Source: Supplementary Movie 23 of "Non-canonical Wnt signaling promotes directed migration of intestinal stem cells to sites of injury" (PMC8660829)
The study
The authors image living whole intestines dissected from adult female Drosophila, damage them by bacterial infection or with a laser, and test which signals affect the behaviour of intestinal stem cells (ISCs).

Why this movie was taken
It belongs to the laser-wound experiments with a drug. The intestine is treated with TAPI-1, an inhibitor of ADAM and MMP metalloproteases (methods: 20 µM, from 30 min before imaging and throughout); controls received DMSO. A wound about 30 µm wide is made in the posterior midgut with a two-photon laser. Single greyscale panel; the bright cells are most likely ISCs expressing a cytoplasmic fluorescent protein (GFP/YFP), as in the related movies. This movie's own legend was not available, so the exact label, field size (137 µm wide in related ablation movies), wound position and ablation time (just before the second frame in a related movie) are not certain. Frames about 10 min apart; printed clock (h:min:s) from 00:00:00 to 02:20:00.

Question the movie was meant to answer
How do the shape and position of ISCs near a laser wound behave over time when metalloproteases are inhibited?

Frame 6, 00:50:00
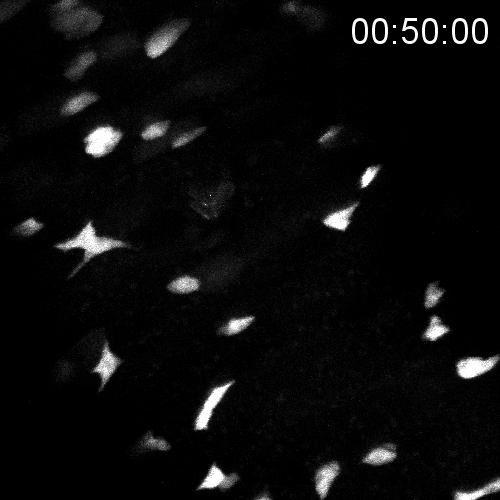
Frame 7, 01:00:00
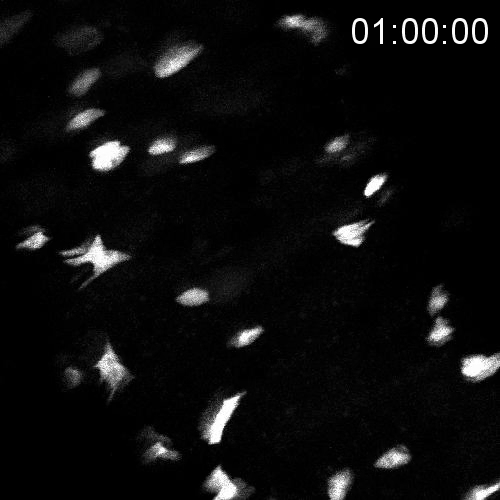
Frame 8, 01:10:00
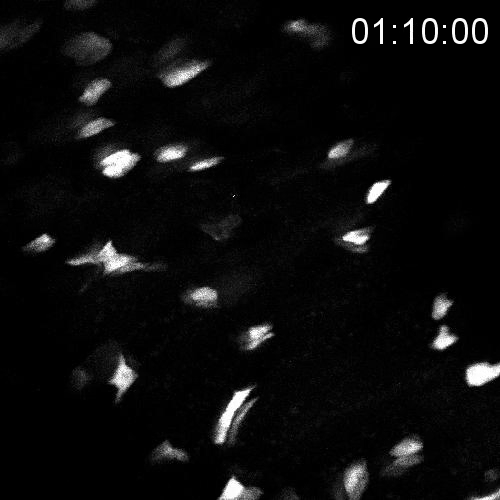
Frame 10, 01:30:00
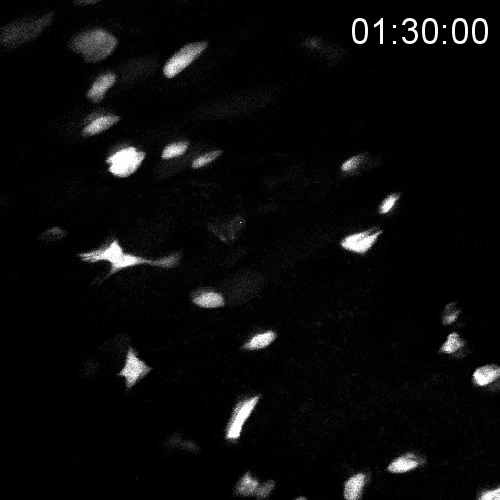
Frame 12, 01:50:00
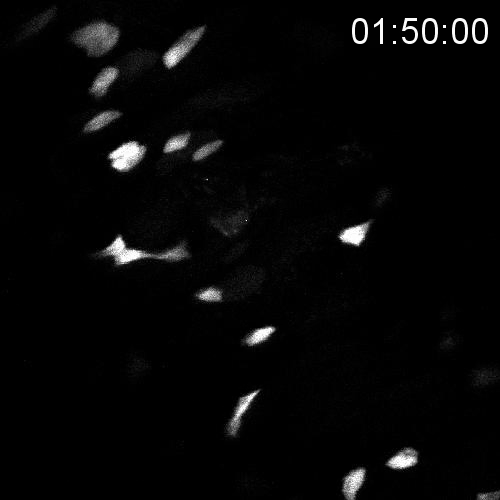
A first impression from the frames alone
One ISC pair slowly builds a lasting, thin-necked, club-ended arm under TAPI-1, starting about an hour after probable wounding. Frames show a faint extra tip at 00:50, a clear tapering extension at 01:10, a club-shaped end at 01:30, and an arm kept to 02:20 with a flared, two-lobed end. The body stays roughly in place among its neighbours. The delay, thin neck, widened end and lack of body advance suggest protrusion uncoupled from cell-body translocation. Inference: metalloprotease activity may matter more for body release or matrix passage than for protrusion. The arm stays sharp while flank cells come and go with focus, which supports a real structure. One pair in one gut, with no matched DMSO movie here, limits the reading.

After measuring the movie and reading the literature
One stem cell still reaches out despite blocker
In a wounded fly gut treated with a metalloprotease blocker, one stem cell (or touching pair) slowly grew a thin, club-ended arm while its body hardly moved; wounded guts without the drug show similar arms, so this is most likely a cell that escaped the block and not a new effect of it.

Not tested, and not testable here: why this cell grew an arm. There is one such cell in one TAPI-1 gut, no z-stack, and no matched DMSO movie.

What is seen is solid. A star-shaped stem cell (or touching pair) in a laser-wounded gut extends an arm on the side of the faint patch. A horn reaching 7-9 µm from the body core lengthens from 00:50 to 18 µm by 01:30 and holds near 20 µm, with a neck of about 2 µm and an end of about 6 µm. It brightens while the movie darkens. The body shifts by less than 3 µm. Ablation came 30 s before the second frame; the patch is probably, not certainly, the wound.

The interpretation, that the drug separates protrusion from body release, is not supported. In the ablation movie without drug several cells grow thin-necked, swollen arms of 11-15 µm starting at 00:40-01:10, and Supplementary Fig. 1C shows long branched arms after ablation. The paper states that most bodies near a wound stay in place for the first 2.5 h (Fig. 1C) and reports displacement by 4.5 h, so a movie of 2 h 20 min cannot show failed release.

Two of my measurements cut the other way. Bodies in the untreated wounded gut moved more than here: 2 of 20 objects exceeded 3 µm after an affine fit (4 of 20 after a similarity fit), against 0 of 12 here, and 9 of 16 over a longer window. Some of that looks like tissue drawn towards a larger wound; of five arm-bearing cells, one exceeded 3 µm. The undamaged gut also gave 0 of 12. And 2 of 16 undamaged cells passed my growth test, so baseline extension is a live rival at about 18%.

Protease inhibition here mainly reduces protrusion. Fig. 4D shows about 68% of stem cells protruding with DMSO and about 14% with TAPI-1, one gut near 35% (read by eye). In this gut 1 clear grower of 12 cells tracked to the end (a second is an edge case) fits that residue; the untreated gut gave about 5 of 16 by the same approximate test. An escaper is therefore most likely, about 70%. The legend's 'abolishes' overstates it; the text's 'decreased' is right.

The nearest paper is the source itself. What is left as new is the description of one cell.

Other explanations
1) Baseline, wound-independent extension of an already branched cell: about 18%. For: processes in frame 1, 2 of 16 undamaged cells extend by the same test, 8% in the paper. Against: growth follows ablation, on the patch side, with Movie 6 timing; the undamaged cases are shorter (10-11 µm). 2) Metalloprotease inhibition blocks body release but spares protrusion (first reader): about 5%. For: 0 of 12 bodies moved over 3 µm here against 2-4 of 20 in Movie 6. Against: undamaged guts also give 0 of 12; 4 of 5 arm-bearing Movie 6 cells stay under 3 µm; in the paper TAPI-1 reduces ablation-induced protrusion, and Timp or Mmp1 RNAi reduce it after infection. 3) Focus change revealing an old arm: about 4%. Against: stepwise growth with local neighbours in focus and no trace in brighter early frames. 4) A second cell of a pair sliding out, or an adjacent dim cell: about 3%; no nuclear marker to test it.

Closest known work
Nearest: PMC8660829 (source, opened): same assay; wound-induced arms, mostly stationary bodies early, and residual protrusion under TAPI-1. Left as new: only the description of this single cell. Its Klar RNAi result is arm growth without body movement, from a different cause. PMC6874589 (opened): midgut ISC lamellipodia-like protrusions 0.75-7.9 µm; shorter, unwounded, no drug. PMC6795481 (opened): Mmp1 knock-down in trachea leaves persistent growth-cone-like protrusions and slows invasion; another tissue. PMC7366633 (opened): Timp suppresses dissemination of RasV12 midgut cells; transformed cells. PMC9578704 (opened): motility of ISC siblings in explants; no wound-directed arms in passages read. Search for TAPI-1 in fly ISC migration found only the source as relevant.

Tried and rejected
Display scaling or bleaching: rejected. Drift: rejected by neighbour distances and fits. My own first claim that untreated bodies 'largely stay put' was by eye; measurement showed more body movement in Movie 6 than here, so it is narrowed. 'No arm in the undamaged gut' was by eye; 2 of 16 pass the growth test, so it is narrowed. 'Longer than control arms' is not used as evidence of novelty, since Supplementary Fig. 1C shows long arms without the drug. Similarity fit between frames 1 and 2 was poor (16 µm) and the affine is local only. Tracking in a check stopped early for four of five Movie 6 cells; a check splits some arms from bodies and misses cells, so its growth counts are approximate and low.

